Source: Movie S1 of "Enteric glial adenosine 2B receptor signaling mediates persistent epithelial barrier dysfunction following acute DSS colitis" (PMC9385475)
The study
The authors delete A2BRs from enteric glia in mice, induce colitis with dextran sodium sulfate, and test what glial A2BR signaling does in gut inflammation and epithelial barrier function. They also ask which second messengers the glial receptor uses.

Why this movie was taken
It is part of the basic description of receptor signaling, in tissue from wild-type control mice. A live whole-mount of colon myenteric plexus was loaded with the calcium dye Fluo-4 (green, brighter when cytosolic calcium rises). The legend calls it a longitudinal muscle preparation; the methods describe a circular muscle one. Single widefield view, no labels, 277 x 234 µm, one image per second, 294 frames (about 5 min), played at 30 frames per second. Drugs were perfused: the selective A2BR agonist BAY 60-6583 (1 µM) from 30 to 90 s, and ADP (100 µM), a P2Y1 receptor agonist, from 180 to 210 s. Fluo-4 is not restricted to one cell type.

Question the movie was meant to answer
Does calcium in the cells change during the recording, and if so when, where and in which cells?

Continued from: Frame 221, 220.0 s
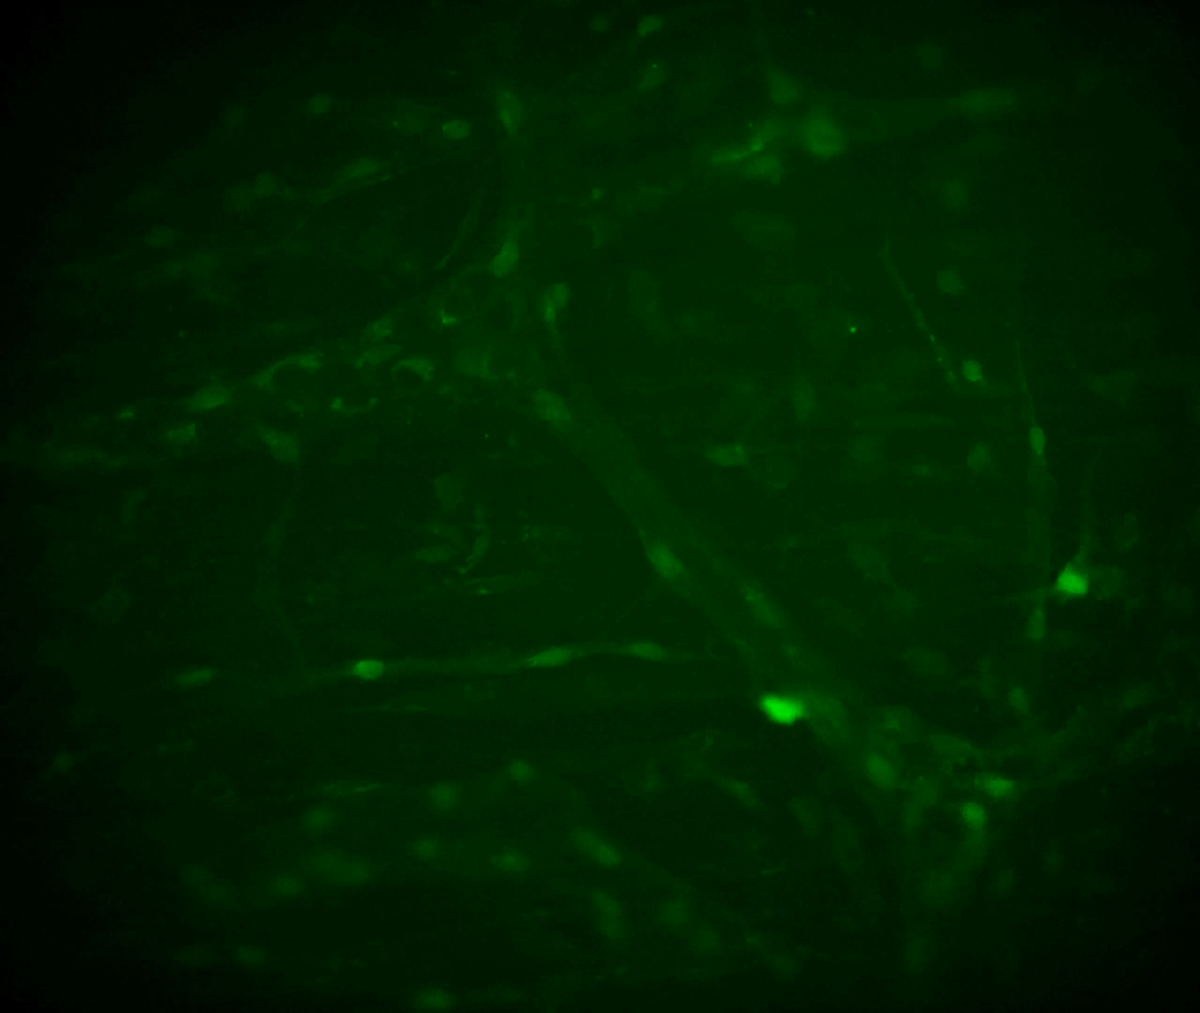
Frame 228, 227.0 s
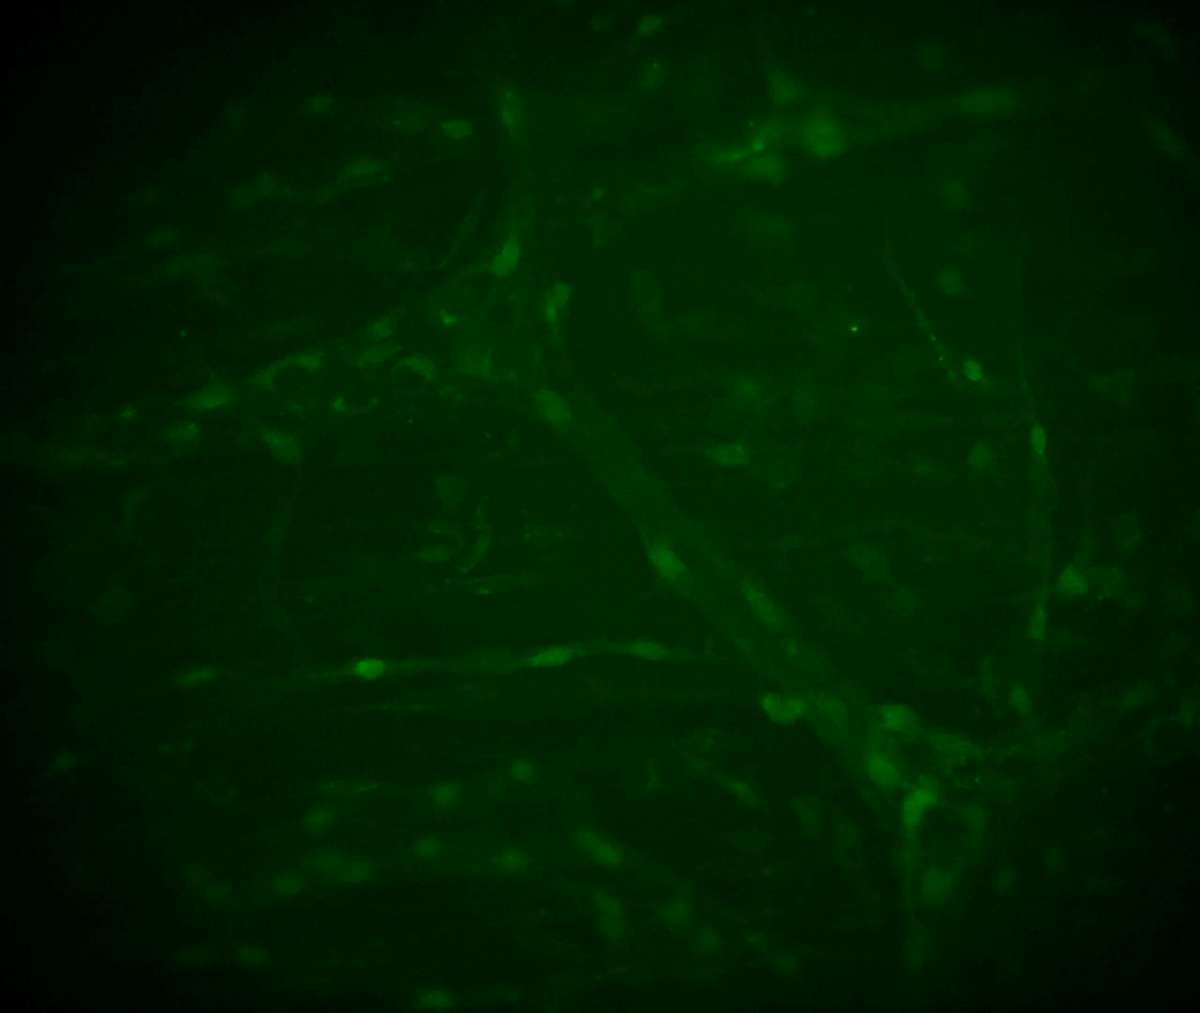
Calcium is now falling in the first responders while a second set of cells in the lower cluster takes over. The rounded cell where the tract meets the cluster has lost about nine-tenths of its rise by 227 s. The cell with the thin process and the two far-side cells have each lost roughly four-fifths or more, so the early group recovers over a similar 6-10 s. From about 222-225 s, Fluo-4 rises in cells within the cluster, including one curving around a dark, rounded space. That shape suggests glia around a weakly loaded neuron, though no marker confirms it. This second rise is smaller, and the curved cell is already dimming slightly.

The decline probably reflects calcium pumping back into the endoplasmic reticulum and out of the cell as IP3 falls. The staggered starts fit uneven ADP arrival or signals between cells: elsewhere, enteric glia pass calcium waves that depend on connexin-43 hemichannels (reviewed in PMC4490256). These frames show no clear wavefront, and cells with no visible link to the cluster join in. An isolated body over the muscle rises by about half at 224-225 s, and faint elongated bodies, possibly muscle or interstitial cells, appear near the far upper edge. That favours purine reaching each cell from the bath.

The upper cluster and the spindle cells on the long lower strand stay nearly quiet. From about 224 s the tissue also begins to slide slowly, reversing its earlier drift.

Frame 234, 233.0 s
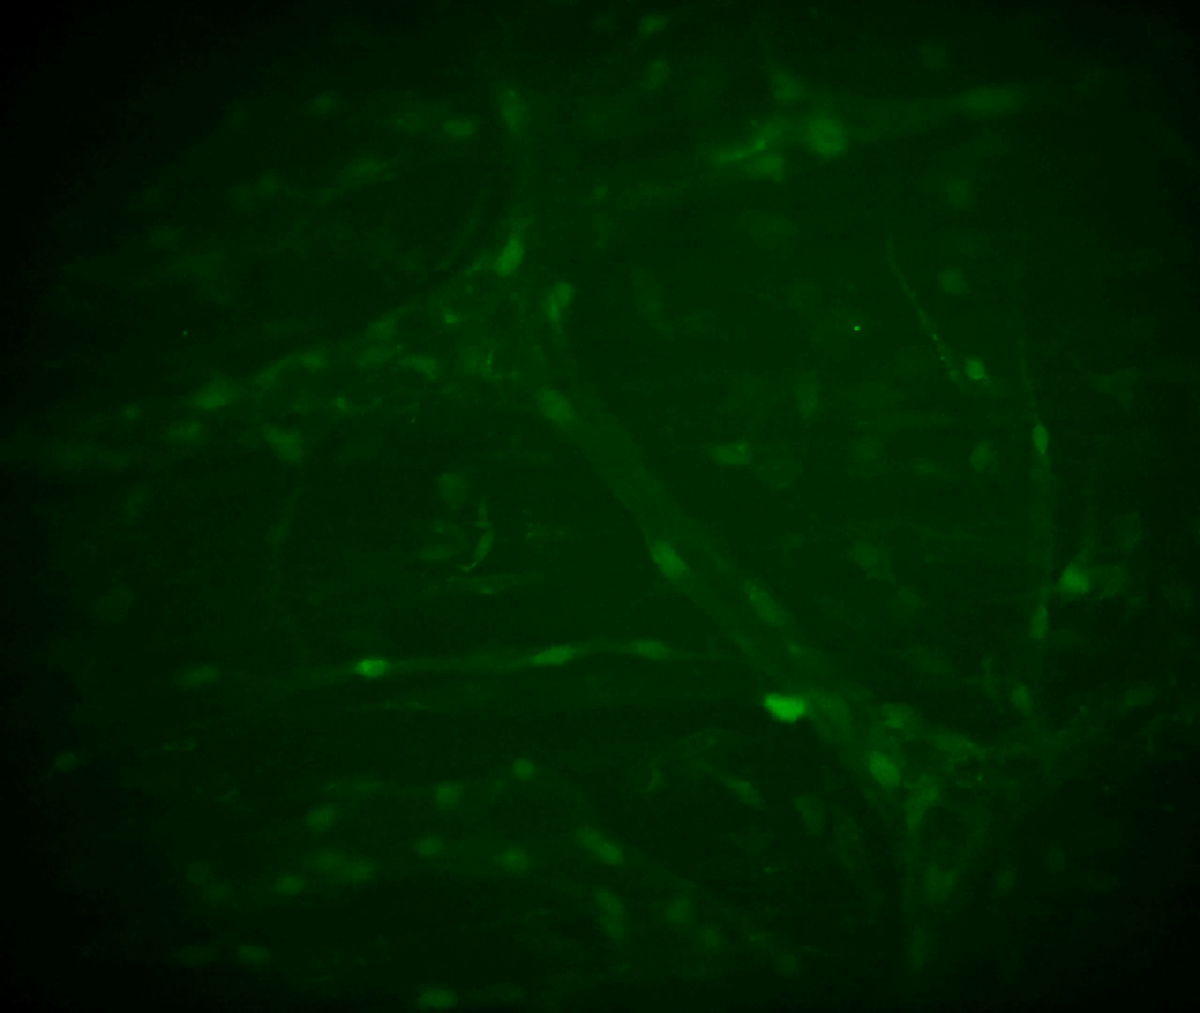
Calcium rises a second time in two of the first responders while the second set of cells recovers. The rounded cell where the tract meets the cluster settles close to rest by 229-230 s, starts up again at 231 s, jumps at 232 s and is only slightly dimmer at 233 s. The cell beside the fine strand also falls back, then rises more modestly at 232-233 s. Two of the muscle-layer bodies that lit with them at 217 s brighten again at 231-233 s. Meanwhile the curved probable glial cell and most of its neighbours fade.

The whole first group therefore repeats after the same interval, about 16 s, although its members lie some 75 µm apart with no visible link. A store that empties, refills and releases again as IP3 receptors recover could make one cell spike twice, but unconnected cells would not be expected to keep the same interval by chance. A shared second stimulus, such as a second pulse of ADP in the bath or ATP released by neighbours, fits better. Their receptors and stores can clearly still respond. Interstitial cells can also oscillate, although the long silence of the two large responders' baseline argues against regular pacing.

The upper cluster and long lower strand remain nearly quiet. Small changes there come with continued sliding of the tissue, by more than half a micrometre since 224 s, so they need not be calcium.

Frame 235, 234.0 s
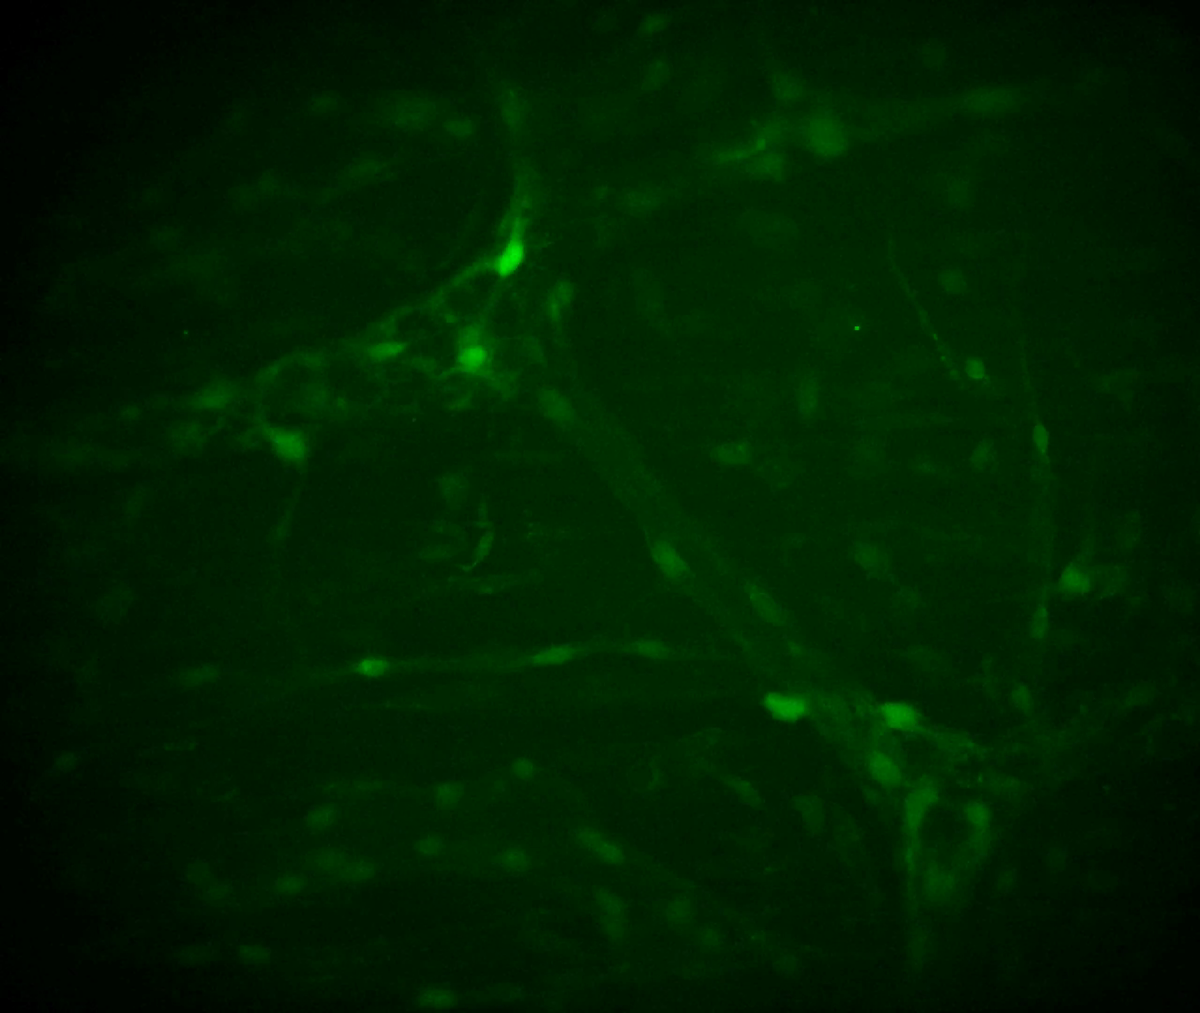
Calcium now rises across the upper cluster, which stayed nearly quiet while the lower one responded. Within one second Fluo-4 jumps in several cell bodies and in thin branches that link them and enclose dark, rounded spaces. This net around weakly loaded, probable neurons is typical of intraganglionic glia, so it is the best evidence of identity so far, though no marker confirms it. Nearby tract cells and muscle hardly change, so a focus shift cannot explain it.

Cells in the lower cluster brighten in the same second, including some bordering a dark space, while the rounded cell at its edge dims slightly. Several of these lower cells already fired at 220-226 s, so they are responding for the second time and the upper cells for the first. The clusters lie about 140 µm apart, too far for a typical glial wave to cross in a second, and the tract between stays quiet. A shared trigger is more likely, such as spreading ADP or purines released by active neurons; in rat colon P2Y1 is found on myenteric neurons (PMC10773096), so ADP could excite neurons directly.

The upper cells' silence during BAY 60-6583 was therefore probably not due to inability to raise calcium.

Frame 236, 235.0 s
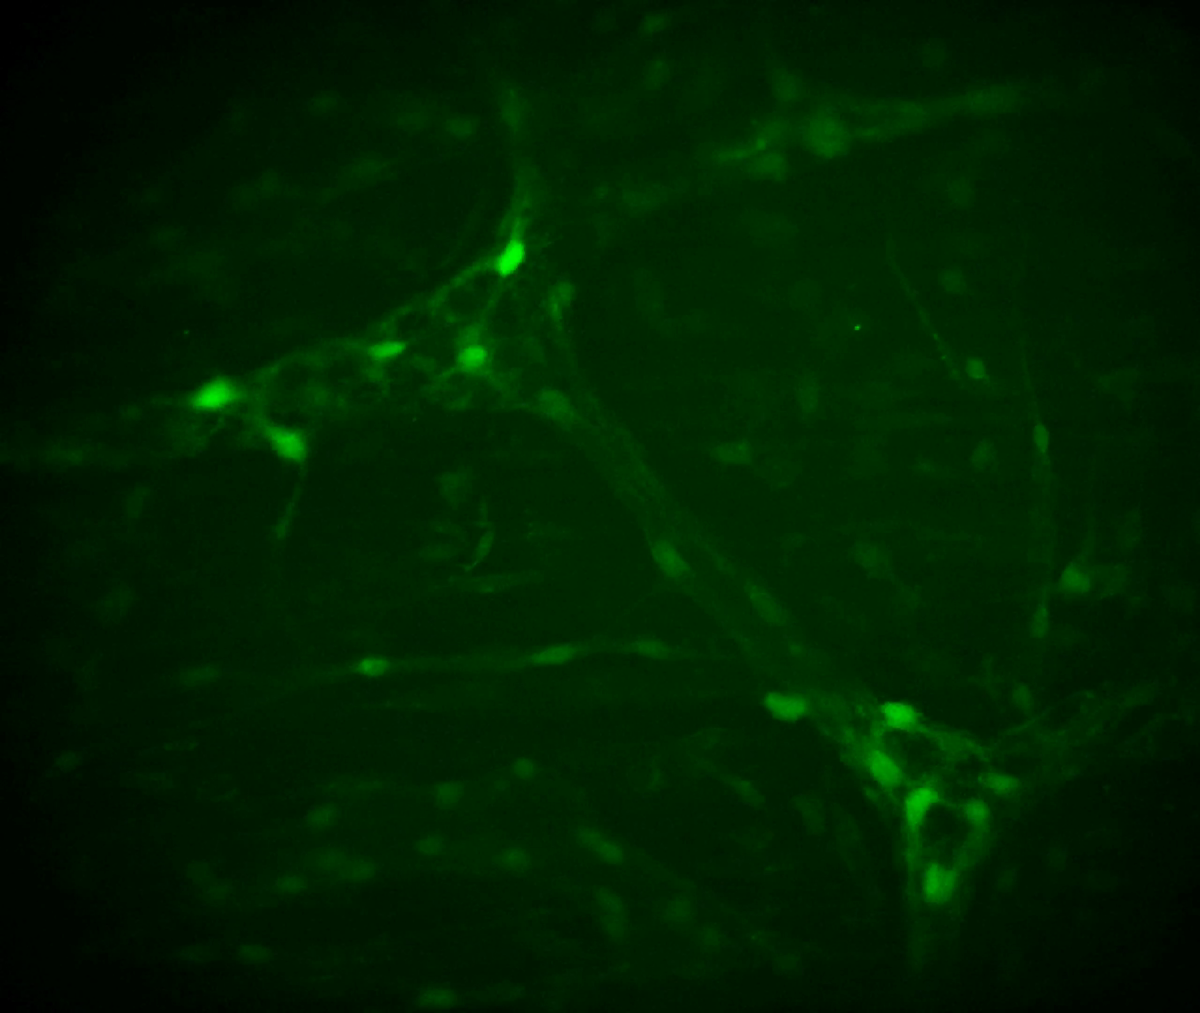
Calcium recruitment spreads within both clusters at once. At the outer end of the upper cluster, a cell that was barely raised a second earlier jumps to among the brightest, about 20 µm from a neighbour that was already rising and now brightens further along with its thin process. Other early cells there hold or climb. In the lower cluster, several cells and the net around dark, rounded spaces brighten strongly, including one at the base of the largest space, while the rounded cell at the edge keeps dimming.

This pattern fits probable intraganglionic glia nearing a shared IP3 threshold at slightly different times. Local coupling could have recruited the outer cell, but two frames cannot show that. Both clusters rising together still favours a common trigger.

Fine fibres in the tract and the upper far strand now brighten faintly too, so the tract is no longer fully quiet; these could be glial processes or axons, with slight refocusing contributing. Spindle cells on the long lower strand do not respond, so recruitment remains selective.

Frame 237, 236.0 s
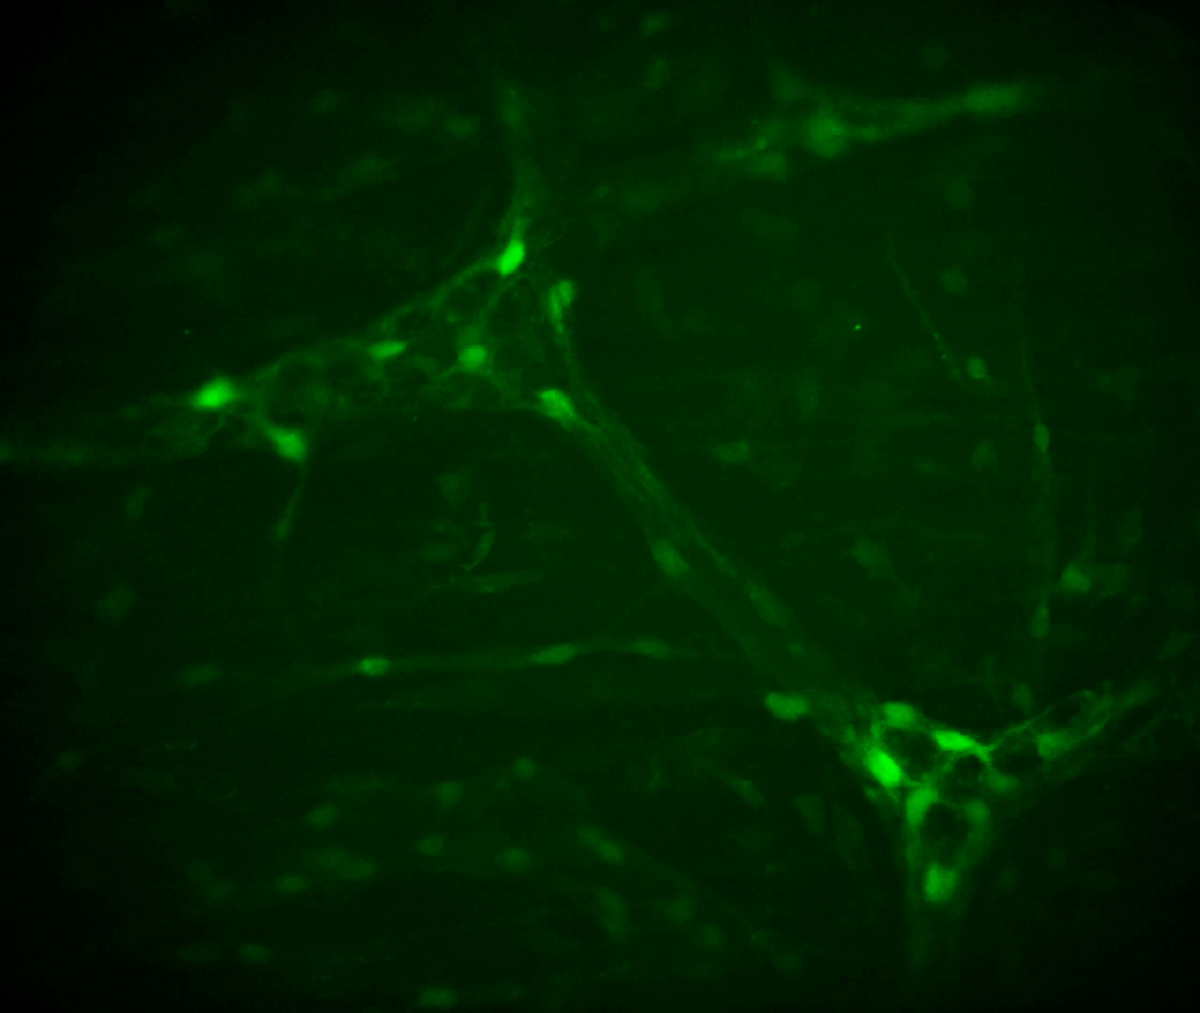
Calcium recruitment now reaches the strands leaving both clusters. The cell where the upper cluster joins the tract jumps from near rest within a second, a neighbour and its process brighten, and fine fibres along the upper half of the tract strengthen. In the lower cluster, a barely visible cell lights up with branches around dark, rounded spaces, and cells on its side strand follow. The upper far strand rises too, while several earlier responders in the lower cluster already fade.

The new branched cell looks like an intraganglionic glial cell, and the tract responders are probably interganglionic glia, though the fibres could include axons. Local coupling could recruit the junction cell, but tens of micrometres of fibre lighting almost together, on separate strands, better fits a shared purine stimulus crossing threshold at staggered times. Mid-tract bodies stay flat, so no wave bridges the clusters. Their steadiness also makes refocusing, which I suggested for the fibres, less likely.

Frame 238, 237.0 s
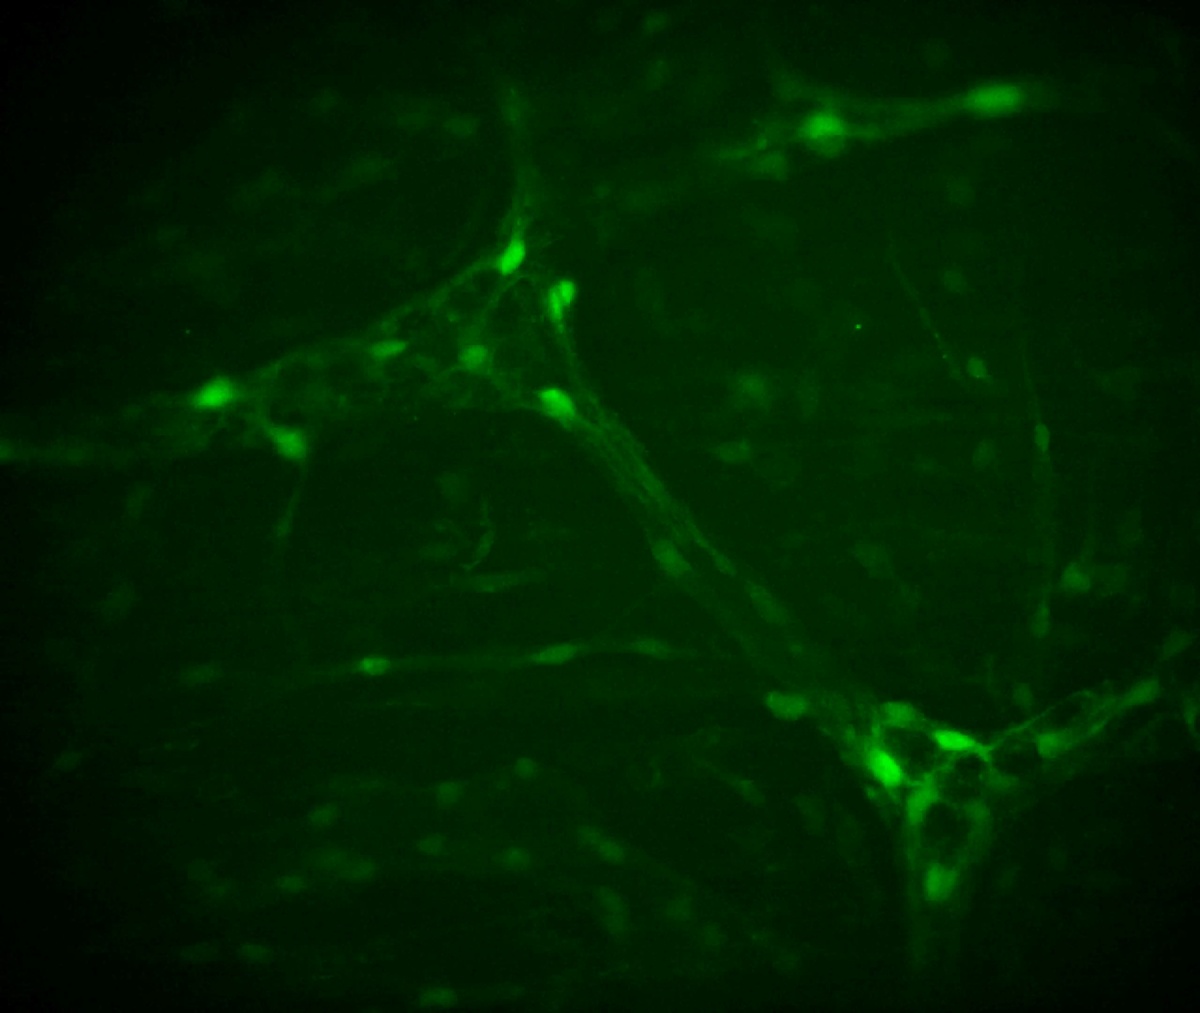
Calcium recruitment now moves outward: the ganglion cores have mostly stopped gaining while cells farther along the strands fire. On the lower cluster's side strand, a cell about 25 µm beyond the previous second's responders jumps, and fainter cells past it rise. The paired bodies at the upper cluster's edge and two bodies on the upper far strand brighten sharply. Tract fibres strengthen further toward mid-tract, yet the mid-tract bodies and long-strand spindle cells stay flat. Two inner upper-cluster cells are already dimming.

Core first, strand later could be local spread between glia, since 25 µm per second is plausible for a wave, or strand cells simply reaching their IP3 threshold later. A blurred cell lying alone over the muscle, with no visible link to either cluster, also lights up within this second, 13 s after its first, slightly smaller rise at 224 s. Like the early responders at the lower cluster, it therefore follows the plexus through both rounds of activity. That favours a purine reaching all these cells from outside over purely cell-to-cell coupling, although both may act. This isolated cell could be interstitial, muscle or extraganglionic glia, so the response is not neatly confined to ganglionic glia.

